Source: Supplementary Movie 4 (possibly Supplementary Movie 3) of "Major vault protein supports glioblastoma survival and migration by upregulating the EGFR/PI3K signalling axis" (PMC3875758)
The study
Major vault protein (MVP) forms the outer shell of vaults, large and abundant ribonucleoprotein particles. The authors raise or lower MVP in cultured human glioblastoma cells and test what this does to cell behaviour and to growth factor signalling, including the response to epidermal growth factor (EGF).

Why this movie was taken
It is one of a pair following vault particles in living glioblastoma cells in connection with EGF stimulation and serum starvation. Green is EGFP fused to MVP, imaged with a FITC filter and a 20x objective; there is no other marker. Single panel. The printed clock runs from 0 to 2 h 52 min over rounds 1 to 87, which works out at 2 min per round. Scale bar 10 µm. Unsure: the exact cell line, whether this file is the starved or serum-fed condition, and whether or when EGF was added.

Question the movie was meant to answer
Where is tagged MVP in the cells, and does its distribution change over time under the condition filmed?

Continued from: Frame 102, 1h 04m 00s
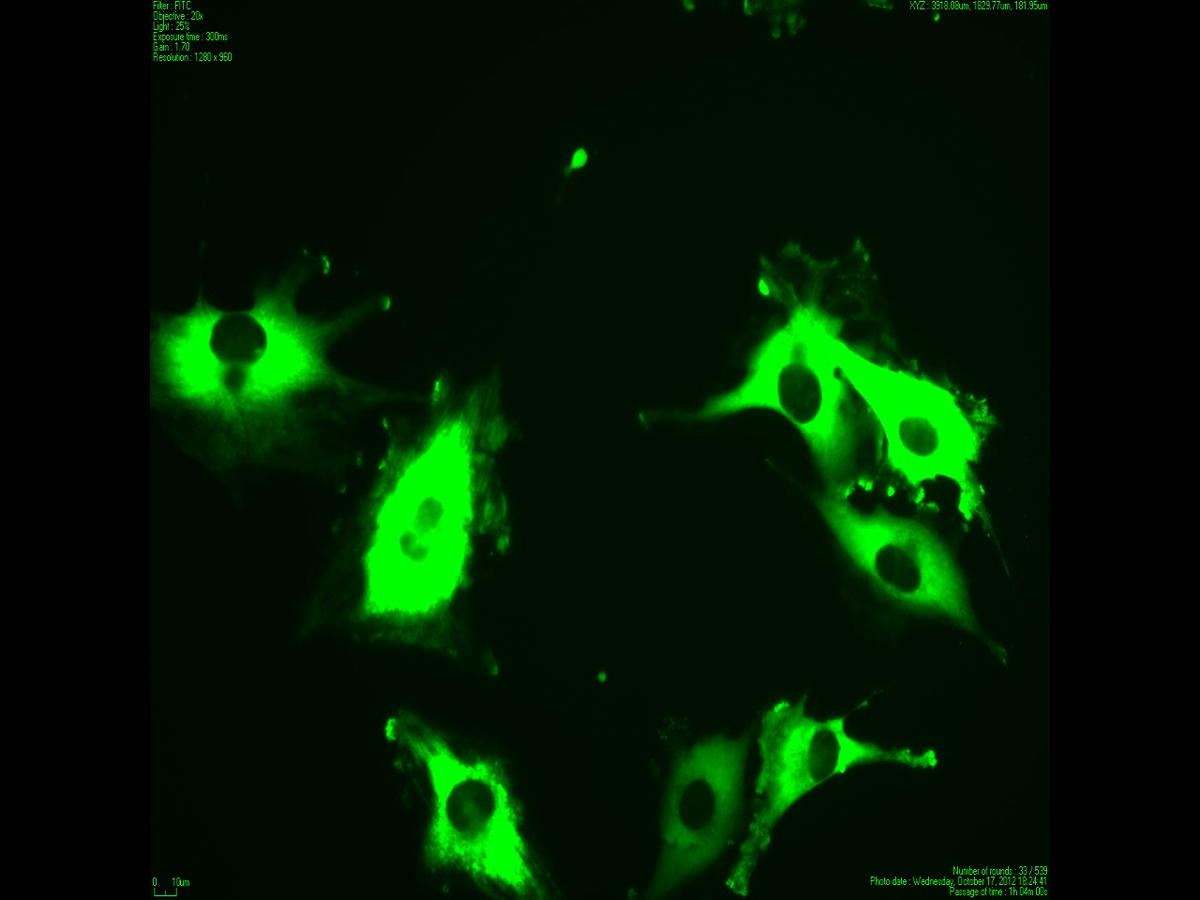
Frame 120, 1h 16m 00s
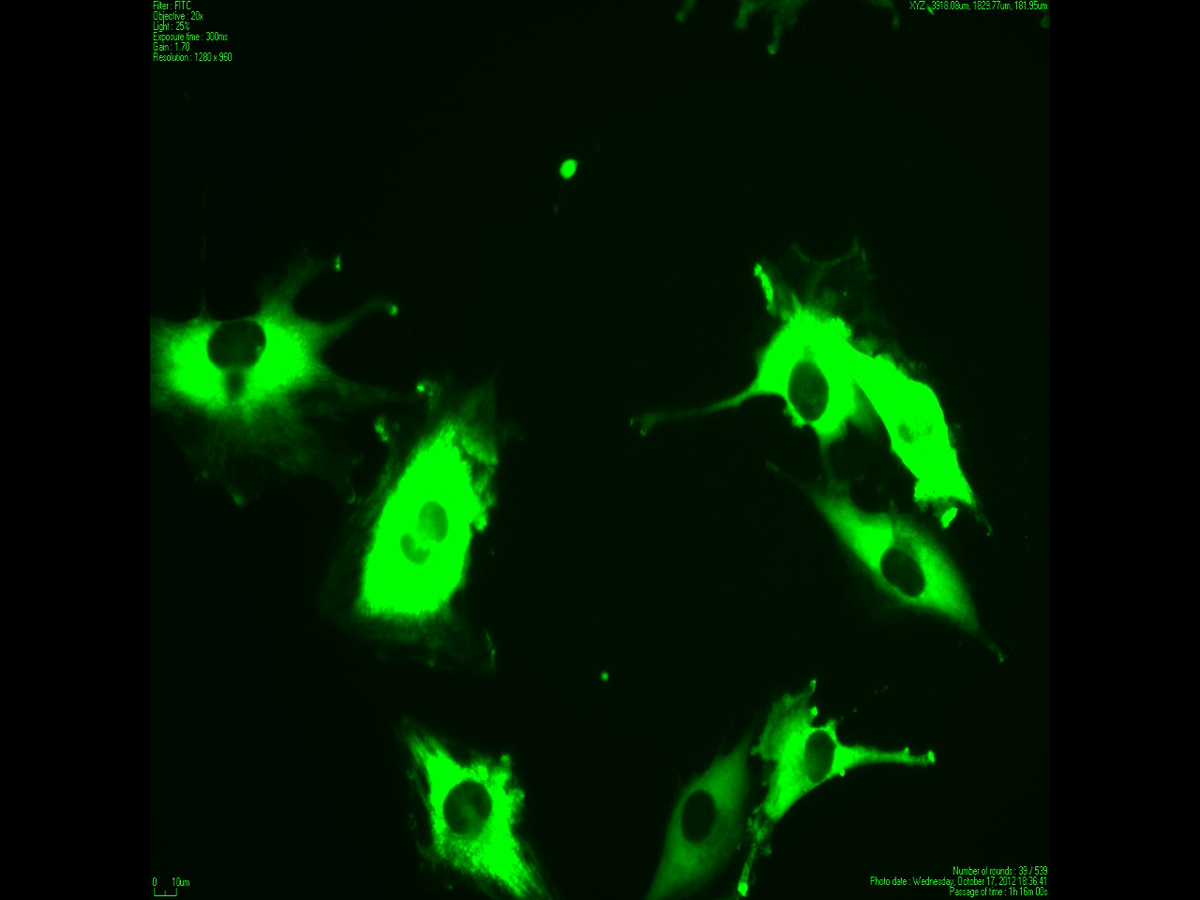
The elongated cell pulls in its protrusions and becomes more compact, probably as actomyosin contraction outpaces adhesion. Between 1h 04m and 1h 08m the MVP-bright lobes in the gap vanish and its thin lower tail shortens. By 1h 12m its outer flank is smoother and the body roughly a third narrower. Its nucleus fades from a clear dark oval to a mottled crescent. This is more likely bright cytoplasm thickening over and under the nucleus than MVP entry, because the fading is uneven and tracks the narrowing. The two-nucleus cell's nuclei, already partly veiled, also stay faint, while the nuclei of the thinner cells remain dark. Widefield images cannot exclude some entry.

The uppermost cell also withdraws its dim lamella from the gap, leaving thin strands. The inward turn was therefore brief, and delayed contact repulsion is possible after all.

Elsewhere, the two-nucleus cell draws its streaky flank into ruffles against its body, and the lower-left cell swaps its tip patch for knobs beside the nucleus. Several cells now retract, but still build local ruffles, so a shared trigger remains unproven.

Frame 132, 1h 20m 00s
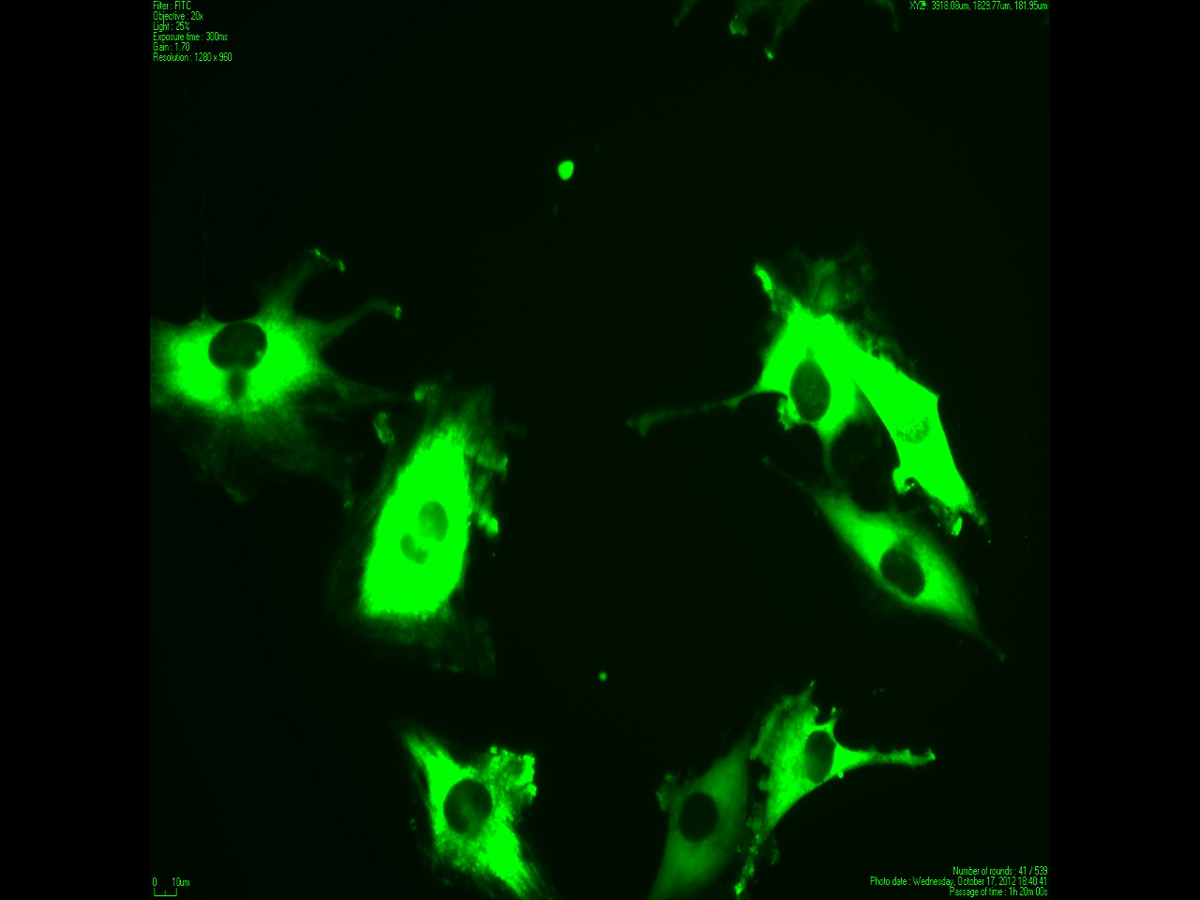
The cells resume pushing out ruffles, so the retraction seen at 1h 16m was not a lasting, shared state. The lower-left cell spreads the knobs beside its nucleus into a mottled, MVP-bright sheet reaching roughly 10 µm further, and the dimmer cell of the lower pair raises a smaller lobe on its free flank. At about 2 µm/min, both fit actin-driven protrusion carrying existing MVP outward. The two-nucleus cell's side ruffles also move out from its body, while its lower rim fades into dim lamella.

The elongated cell stays contracted: its outer flank is now straight with a sharp corner, as a membrane under tension would be between remaining adhesions. It still curls a new lobe from its inner lower flank. Its nucleus becomes harder to see, still probably from cytoplasm over and under it. The uppermost cell's thin fan edge fades as folds brighten closer to its body, consistent with ruffles moving rearward. The two-nucleus cell's nuclei also remain partly veiled, but the thinner cells keep dark nuclei, so nothing here requires MVP to have left the cytoplasm.

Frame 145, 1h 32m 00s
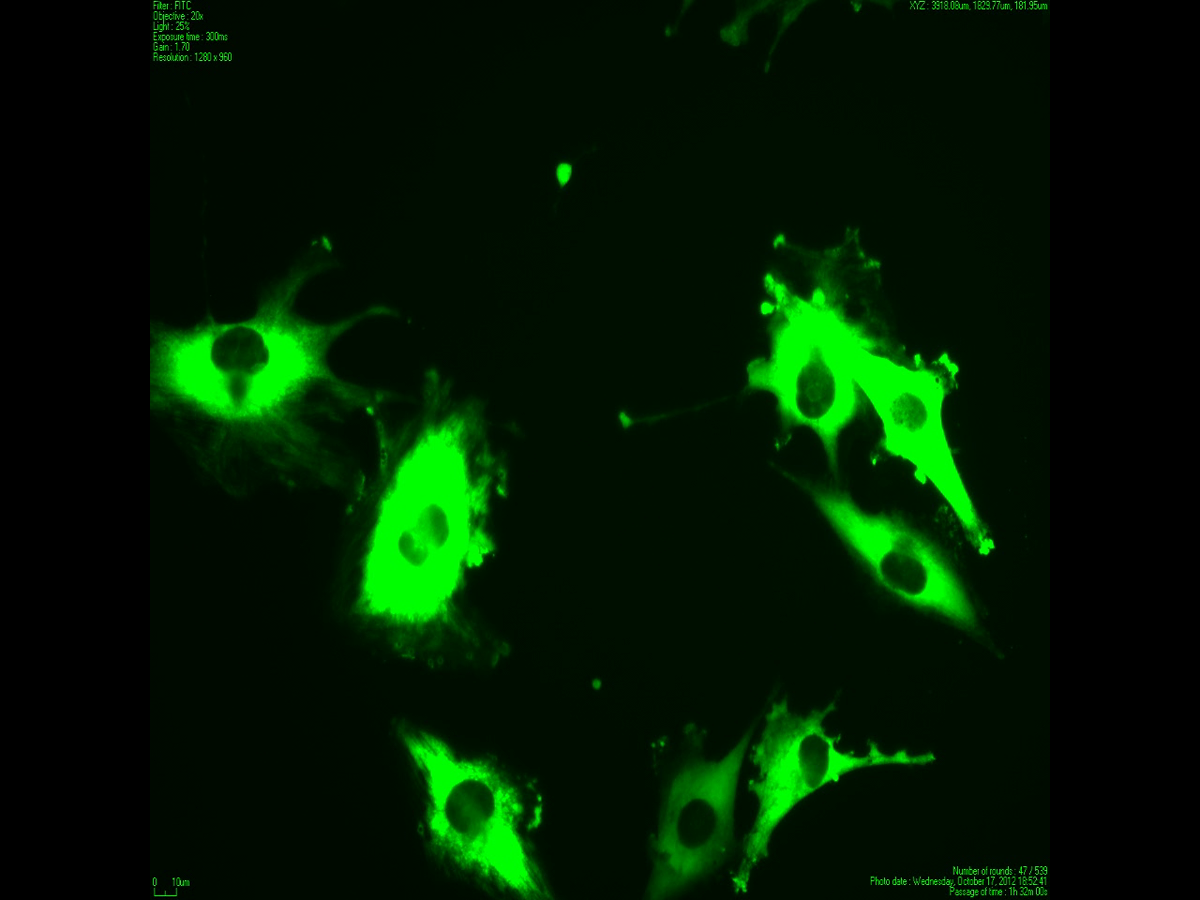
The elongated cell re-spreads, and its nucleus returns as a dark oval. The nucleus is hardest to see at 1h 24m, sharpens by 1h 28m as the outer corner puts out an MVP-bright ruffle roughly 10 µm long, and lies about 6 µm nearer the uppermost cell by 1h 32m. Its reappearance within minutes, alongside the shape change, supports the earlier reading that thick cytoplasm had masked it, although brief entry and export of free MVP is not formally excluded. The two-nucleus cell's nuclei also begin to clear, by 1h 32m, so cytoplasm appears to thin over nuclei in both of these bright cells. The elongated cell's lower body meanwhile narrows into a taper whose tip reaches about 10 µm further, as contents probably shift toward the nucleus.

The uppermost cell brightens its fan rim by 1h 24m, then advances it about 6 µm by 1h 28m, and thins its long side process to a tether, whose persisting tip suggests it is still anchored. The lower-left cell's sheet and the dimmer lower-pair cell's new fan both peak near 1h 24m, then break into fragments. Ruffles thus live only minutes, cell by cell, while MVP stays cytoplasmic.

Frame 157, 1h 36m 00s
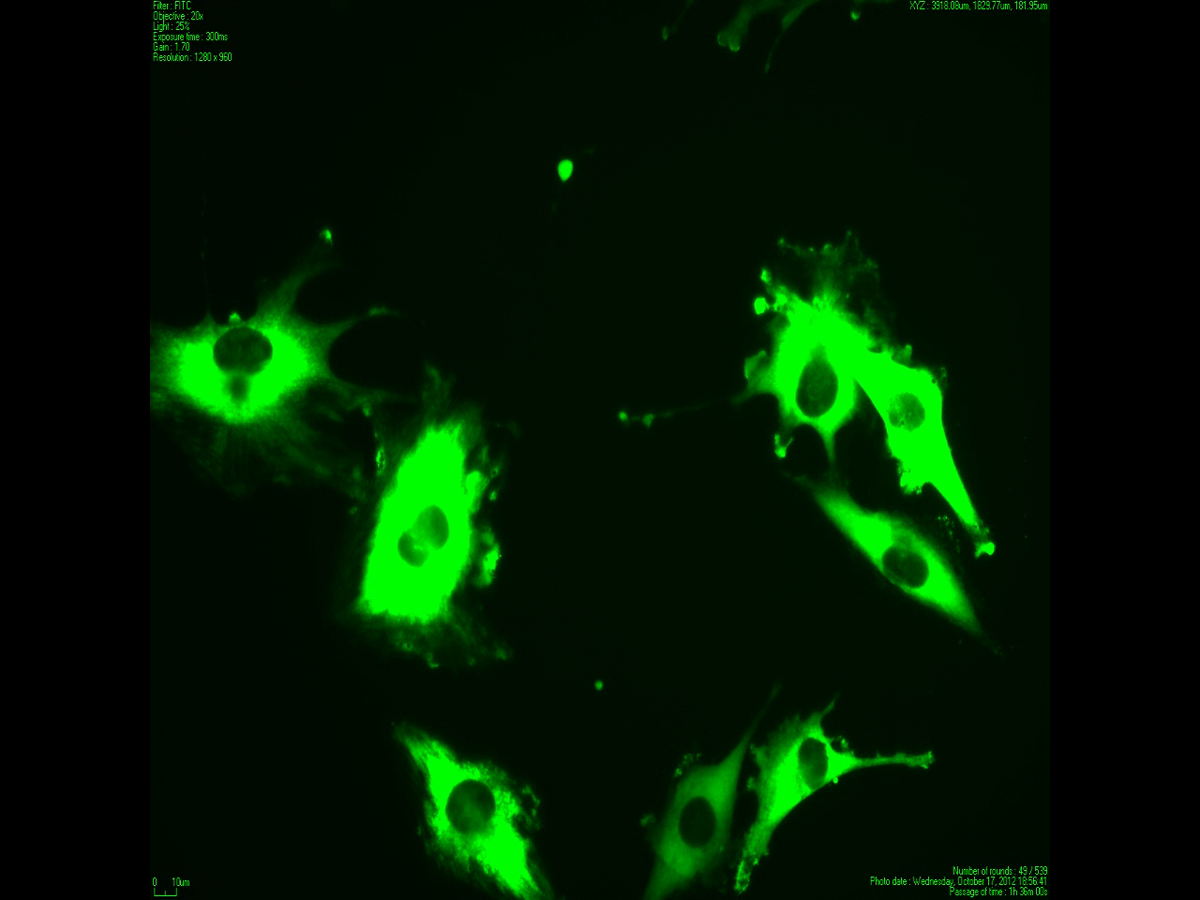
The elongated cell switches its ruffling from the outer corner to the inner lower flank. The MVP-bright corner ruffle built by 1h 32m mostly collapses, leaving small knobs and pits, while the separate inner lobes give way to one broad, scalloped bulge. Actin assembly has probably shifted sides, refilling the new folds with existing cytoplasm. Its nucleus stays visible, so the new bulge brings no fresh masking.

The uppermost cell lets its fan's rim fade while the fork-tipped process below its nucleus thickens. On its tether, the end bead shrinks and a second appears about 11 µm nearer the body. The end hardly moves, so cytoplasm is probably draining back along a still-anchored strand; local swelling is also possible.

In the lower pair, the dimmer cell's fan remnants lie roughly 10 µm closer to the body, and its neighbour smooths a knobbed process but curls a small ring beside its nucleus. Edge activity remains unsynchronised, and MVP cytoplasmic.

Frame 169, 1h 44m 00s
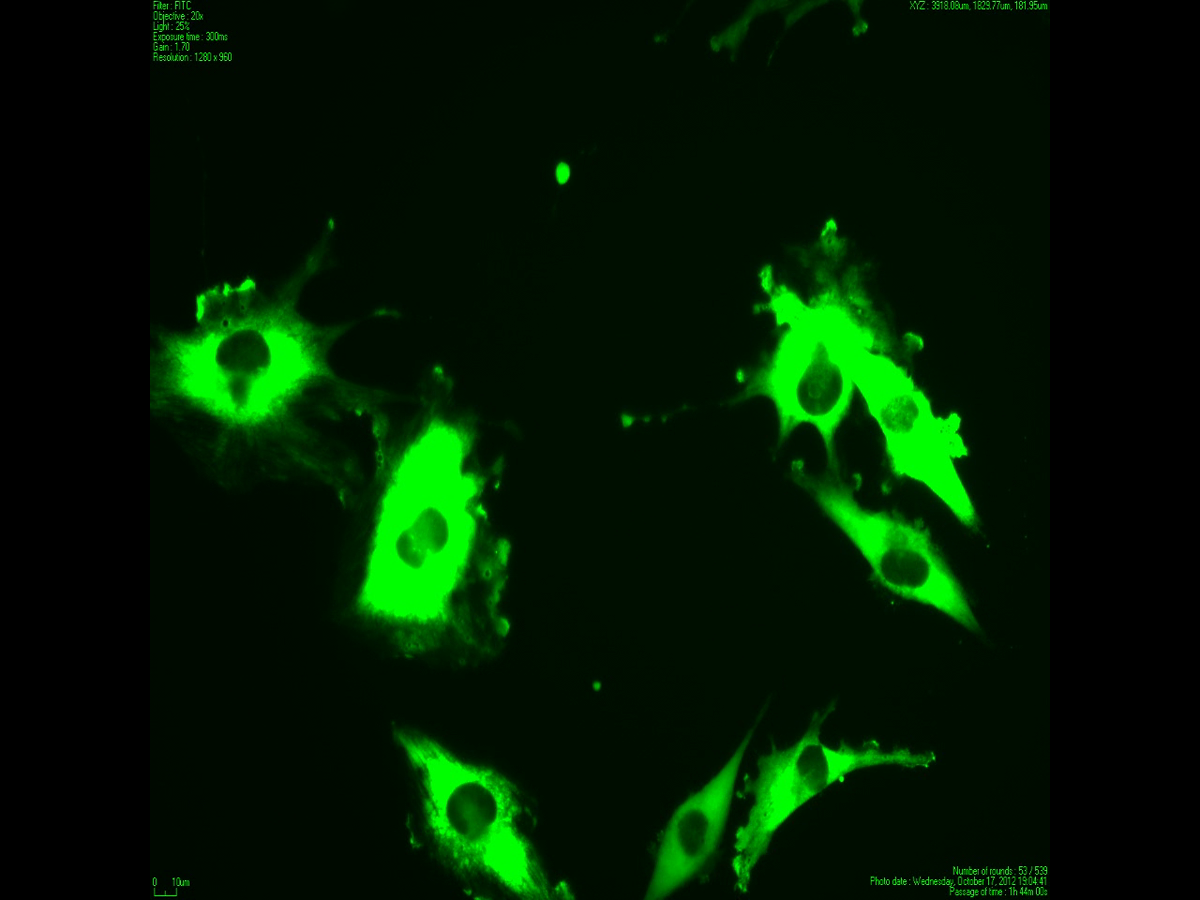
The elongated cell switches sides again: its tip bulb is gone and its inner bulge shrinks by 1h 40m, and by 1h 44m the inner flank is smooth. MVP-bright lobes roughly 8 µm long then appear on its outer flank. Such alternation suggests that actin assembly sites compete for shared components, though chance would look similar.

The far-left cell grows a knob beside its nucleus into a scalloped rim about 10 µm further out (just over 1 µm/min), with a dim lamella and dark holes behind it. The two-nucleus cell likewise spreads compact side ruffles into a rimmed lamella. In both, MVP brightness follows the edge.

The dimmer lower-pair cell instead narrows into a spindle as its nucleus becomes slimmer, probably squeezed by contraction.

On the uppermost cell's tether, the end bead enlarges while smaller beads line the strand. This weakens my one-way draining reading and favours local swelling or tension-driven beading. MVP remains cytoplasmic, and behaviour unsynchronised.

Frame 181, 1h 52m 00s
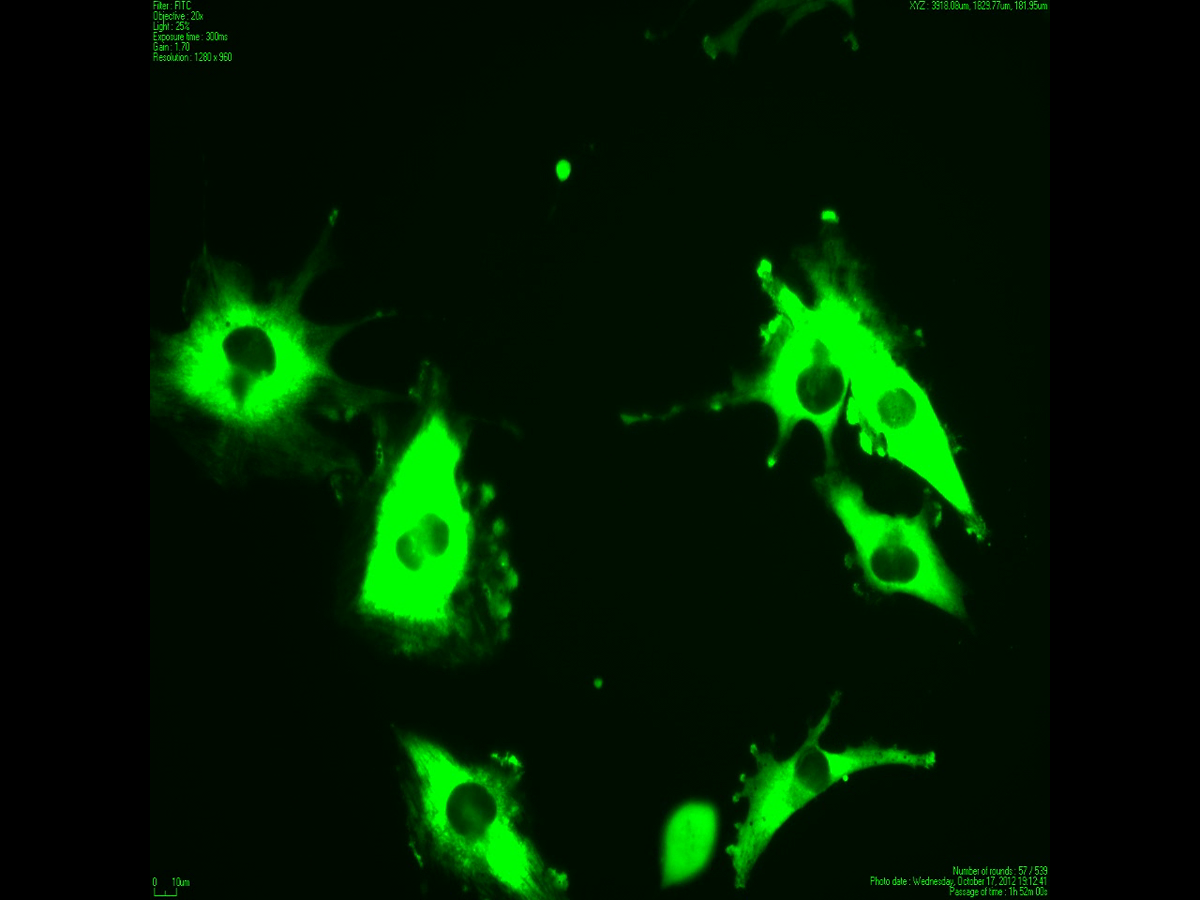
The dimmer cell of the lower pair rounds up, the largest shape change in the movie so far. Its long upper tail withdraws roughly 45 µm by 1h 48m, the lower end follows, and by 1h 52m the body is a compact oval with MVP signal across it and no dark nucleus. Adhesion release plus cortical contraction would explain this. It could be mitotic rounding, in which nuclear envelope breakdown lets cytoplasmic particles mix, but thick, defocused cytoplasm could equally hide an intact nucleus, and detachment or early death is possible. Without a DNA marker, nuclear entry cannot be inferred. The spindle shape and slim nucleus at 1h 44m now look like a prelude to this rounding.

Elsewhere, the far-left cell advances its MVP-bright rim until 1h 48m, then loses it. The elongated cell swaps outer lobes for inner ones between 1h 48m and 1h 52m, continuing its alternation. The dimmer cell beneath shortens both ends and broadens. MVP stays cytoplasmic in these cells.

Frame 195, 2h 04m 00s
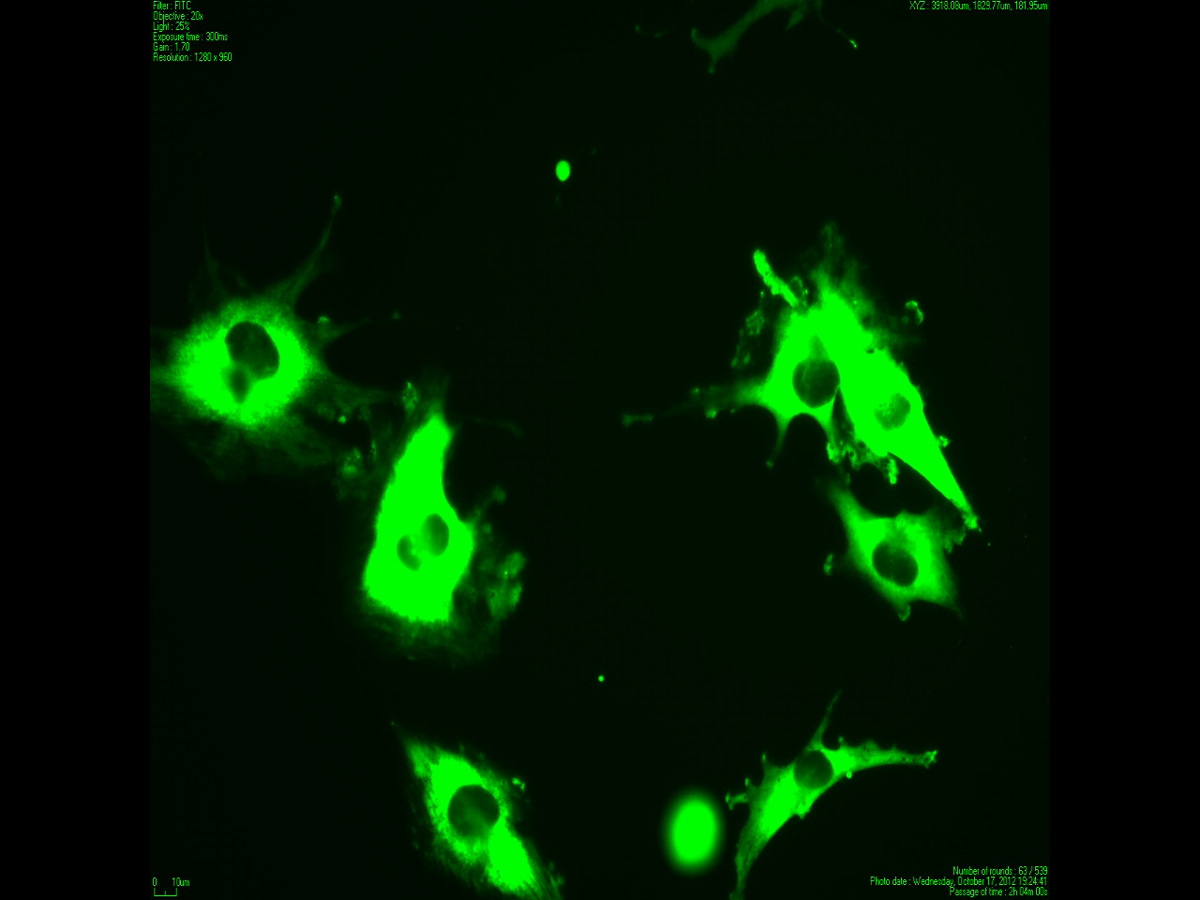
The rounded cell of the lower pair completes its rounding, losing its last pointed end by about 1h 56m and becoming a smooth, defocused ball some 23 µm across by 2h 04m. The blur suggests it has risen above its flat neighbours on weakened adhesions. Without division or fragmentation, mitosis, detachment and early death all remain possible, and bright MVP across the body still cannot be read as nuclear entry.

The elongated cell pushes its inner lobes about 10 µm into the gap. Two compact lobes at 2h 00m become a scalloped, perforated edge by 2h 04m, probably a thin lamella folding behind new actin assembly. Small outer-flank knobs appear simultaneously, weakening my idea that its two sides compete. Its nucleus is partly masked again, probably by overlying cytoplasm.

The two-nucleus cell draws in the upper part of its ruffling flank, so its MVP-dense body becomes pear-shaped with a concave waist, as expected when a tensed edge pulls in between remaining adhesions. The uppermost cell turns short side ruffles into a lacy rim, while its fan loses its bright tip. The lower-left cell raises an arched ruffle by 1h 56m that breaks into fragments by 2h 00m. MVP follows these edges, unsynchronised and otherwise cytoplasmic.

